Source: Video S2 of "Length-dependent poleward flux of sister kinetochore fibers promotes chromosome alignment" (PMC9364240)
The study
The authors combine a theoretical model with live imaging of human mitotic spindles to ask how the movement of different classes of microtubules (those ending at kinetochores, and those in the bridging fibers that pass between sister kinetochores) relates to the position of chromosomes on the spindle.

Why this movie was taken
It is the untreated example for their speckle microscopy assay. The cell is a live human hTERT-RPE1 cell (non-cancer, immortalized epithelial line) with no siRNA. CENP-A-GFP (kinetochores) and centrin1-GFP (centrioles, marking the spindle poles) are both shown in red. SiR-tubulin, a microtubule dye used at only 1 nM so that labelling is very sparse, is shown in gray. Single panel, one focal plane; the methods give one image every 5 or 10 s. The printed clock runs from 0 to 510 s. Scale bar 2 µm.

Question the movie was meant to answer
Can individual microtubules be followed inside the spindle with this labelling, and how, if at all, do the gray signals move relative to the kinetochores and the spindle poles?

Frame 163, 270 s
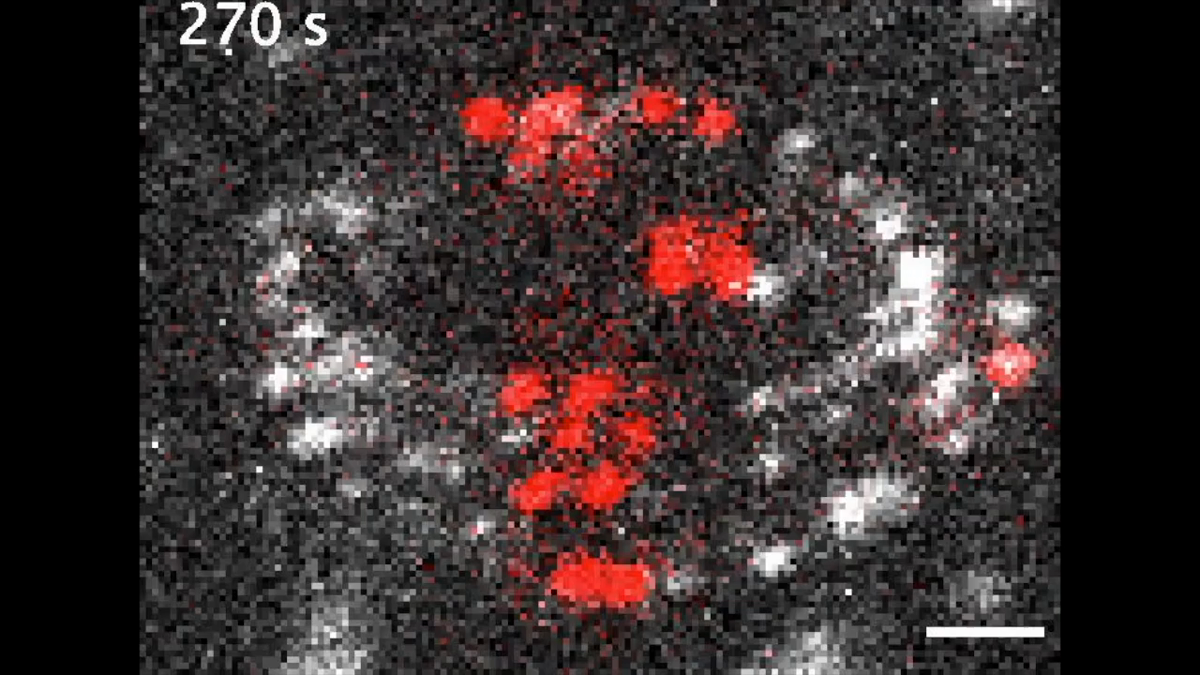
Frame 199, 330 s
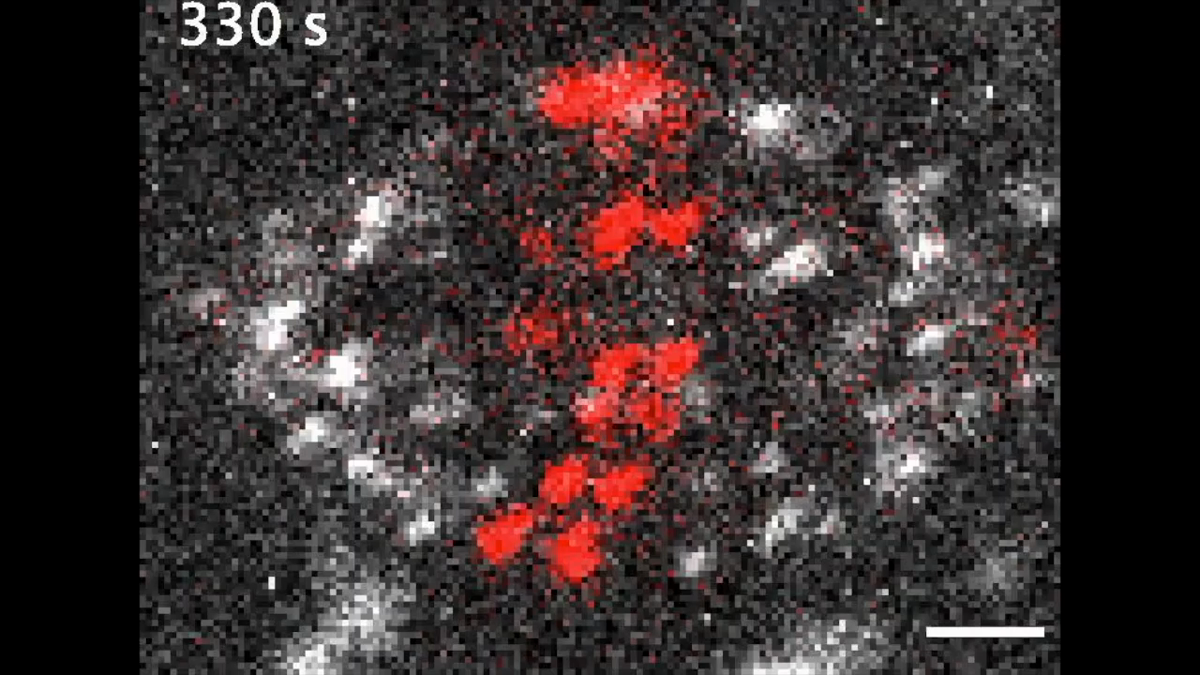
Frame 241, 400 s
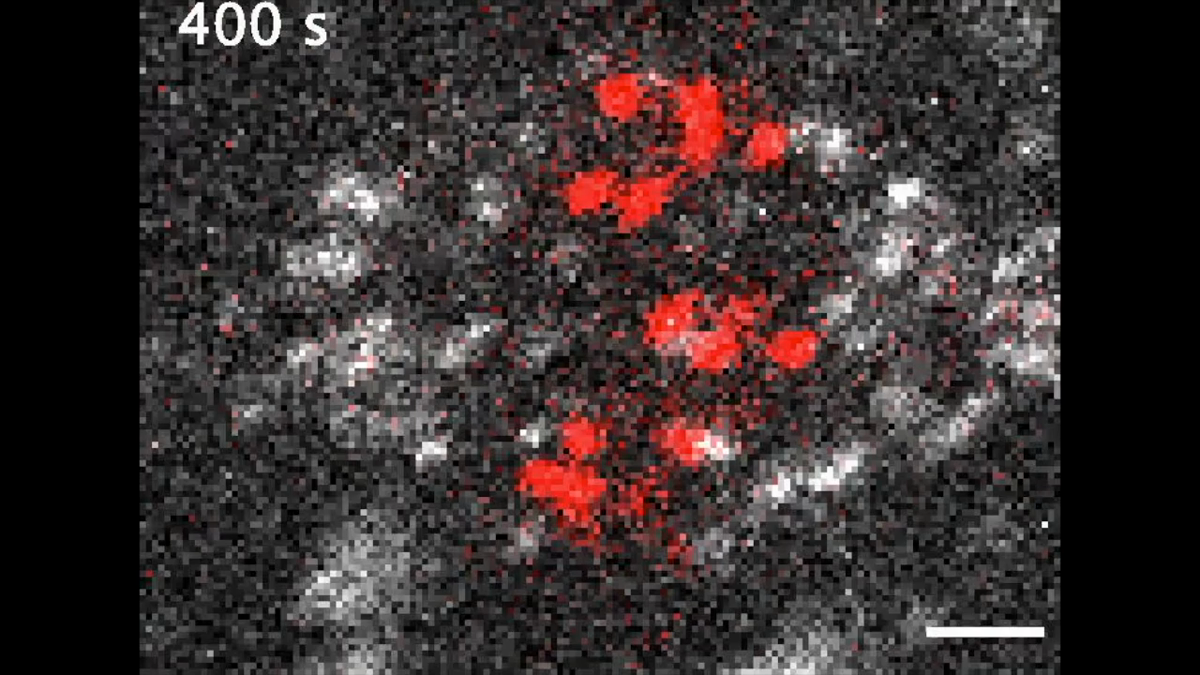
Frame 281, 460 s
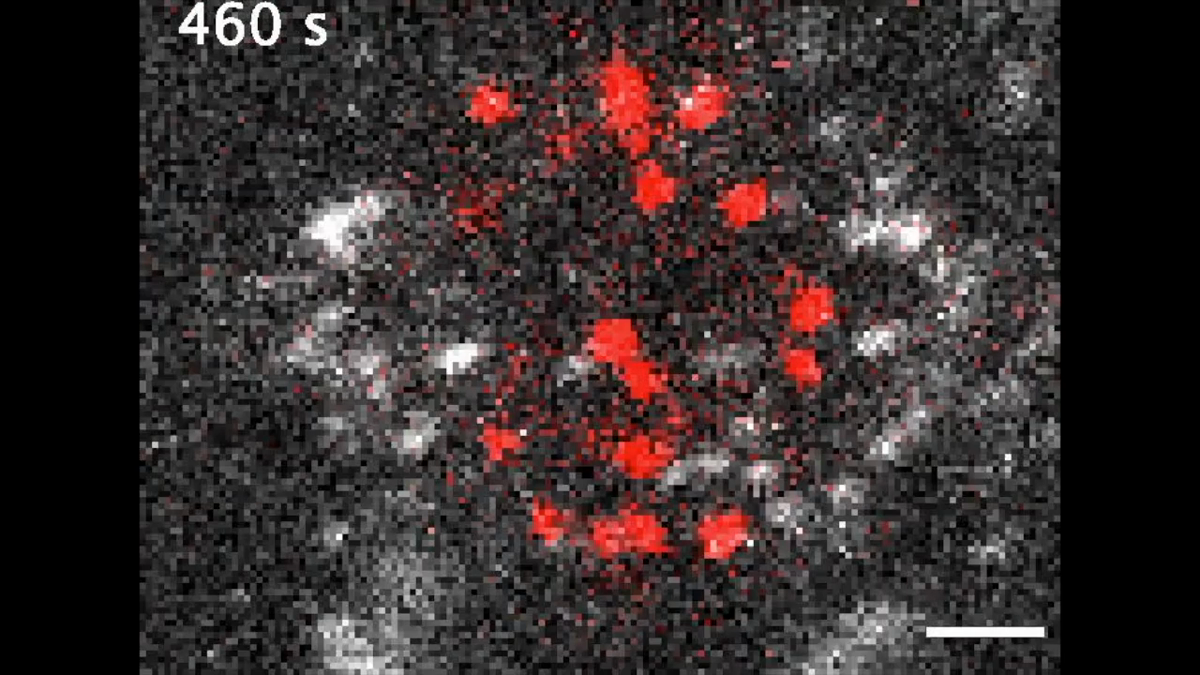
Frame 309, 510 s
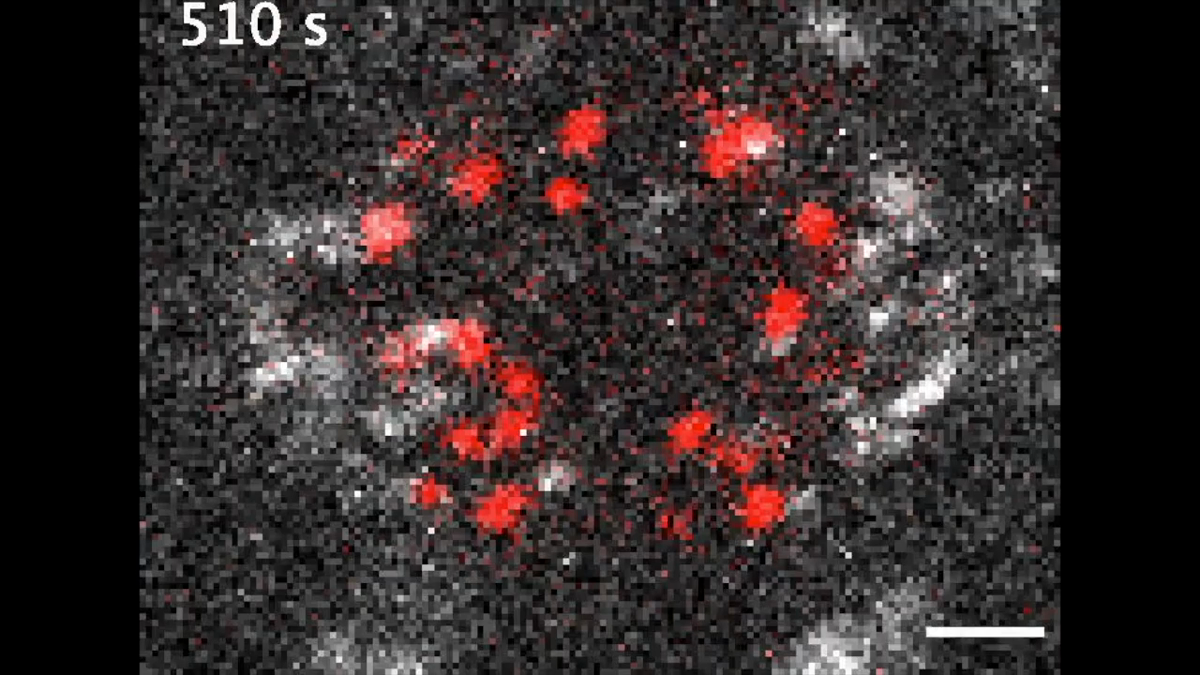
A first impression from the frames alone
A separated anaphase kinetochore appears to go back toward the equator, then resumes poleward movement. Seen: after parting, one CENP-A spot moves about 1 µm back toward the equator between 460 and about 490-500 s, then turns poleward. Its probable sister moves steadily toward the other pole. The upper kinetochore in the same group keeps moving poleward, so a shift of the whole spindle is not enough. Inference: residual arm linkage could drag it, a merotelic attachment could pull both ways, or its k-fiber could briefly regrow as metaphase-type switching persists. The second spot beside it fades at the same time, so a focus-driven identity swap is a serious alternative.

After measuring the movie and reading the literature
One separating chromosome briefly backs up in anaphase
In one normal human cell, one of five right-going chromosomes followed after separation appeared to go back about 1.2 micrometres over 40 seconds and then turn again, a kind of reversal already described by others and whose cause cannot be told from this movie.

What cannot be tested comes first: there is one focal plane, no visible pole at this stage and no chromatin marker, so the cause of this event stays open.

What is seen is one event, in one of five right-going kinetochores followed, in one cell. Anaphase begins at about 430 s. A kinetochore of an early-separating mid-plate pair moves poleward until 460 s, moves back 1.23 µm over four exposures, and has turned poleward in the last one. Three peers followed throughout advance by 0.3-0.9 µm, with no backward step above 0.14 µm; a fourth, its neighbour, moves poleward until it fades at 480 s. The first reader's observation holds. One upper-right spot also drifted about 0.46 µm equatorward at 430-460 s, in a crowded region where the pair may not have parted; I cannot class it.

Splicing and whole-field drift are excluded. A focus swap is unlikely because the spot keeps its brightness and width, but one plane cannot rule it out. A movement of the separating set may contribute: left-going kinetochores speed up and another pair's midpoint also shifts left by 0.2 µm.

Two speckles near the kinetochore stay within about 0.1 µm, and the pole-side gap opens from 1.1 to 2.3 µm during the reversal. If that speckle is on the kinetochore's own fiber, the fiber grew at its kinetochore end. But the speckle is off the line, hardly shows the flux the paper reports for metaphase k-fibers, and was faint or doubled at the end. Regrowth is therefore an inference.

The sister distance never falls; it nearly stalls at 3.64-3.81 µm and then opens to 5.35 µm. Towing by a residual link would give this, but it rests on two intervals in one pair. The spot shows no stretching, a weak point against merotely.

An ordinary transient anaphase reversal is the best reading, at about 55%. The source paper does not report it in the text, Figures 2-4 or Figure S2; Figures 1, 5, 6 and other supplement pages were not opened as images. The behaviour is known: a review describes reversals against advancing peers, and kinetochore-tracking papers model or count them. The other three speckle movies show no anaphase in the frames sampled, so repetition is untested. A z-stack with chromatin and bridge markers would separate towing from switching.

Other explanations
1. Drag by residual arm linkage or a tether, about 20%. FOR: sister separation holds at 3.64-3.81 µm at 470-490 s while both move left at similar speed, then reaches 5.35 µm as A jumps 0.77 µm poleward. AGAINST: one pair, two intervals; no chromatin or bridge marker; separation was still growing when A turned back.
2. Local shift, tilt or rotation of the spindle as the main cause, about 10%. FOR: left-going kinetochores speed up together, the upper pair midpoint moves 0.2 µm left, the outer edge of the right-hand gray signal moves inward by 0.4-1.3 µm overall, and the speckles show less flux than the paper's metaphase values. AGAINST: the other right-going kinetochores advance and B moves oppositely at the same rows.
3. Identity swap through focus, about 8%. FOR: single plane; B fades; spots come and go. AGAINST: steady brightness and width in six exposures; an A/B exchange at 460-470 s needs jumps of about 1 µm. The last 0.77 µm step is the weakest link.
4. Merotelic attachment, about 7%. FOR: it could pull both ways. AGAINST: no stretching of the spot, though this is a weak test near the resolution limit and with a saturated display.

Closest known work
PMC5372008 (opened), the nearest: review stating that a poleward-moving anaphase kinetochore can reverse while its peers continue, with newt data from Skibbens 1993; it says normal human anaphase is smooth with few reversals (citing Su 2016). Same behaviour. Left as new: only this single event, with tubulin speckles beside it and a stalled sister distance.
PMC8629432 (opened by search terms): 3D kinetochore tracking whose model includes an anaphase reversal state; no single event with a speckle reference in the passages I read.
PMC12935310 (opened by search terms): RPE1 data; transient direction reversals counted and more frequent in one condition; effect on segregation called unknown.
PMC7405647 (opened): tethers coordinating partner chromosomes in crane-fly spermatocytes; relevant to the stalled distance, different organism.
PMC8668953 (opened): commentary on lazy kinetochores; lagging, not reversal.
PMC2119582 (Skibbens 1993): tried, not available.

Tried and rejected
Frame duplication or splicing: rejected, evenly spaced exposures. Whole-field drift: rejected, lower background patches mostly move less than 0.1 µm per step; the top-right patch gave a 33 px outlier and was not used. Spot-finding error: rejected, same centroid at three smoothing widths. Swap with B: unlikely. Gray edge as a pole marker: too dependent on which speckles are lit. Other movies as controls: no anaphase in frames sampled. Not rejected: a partial shift of the separating set adding to A's move.

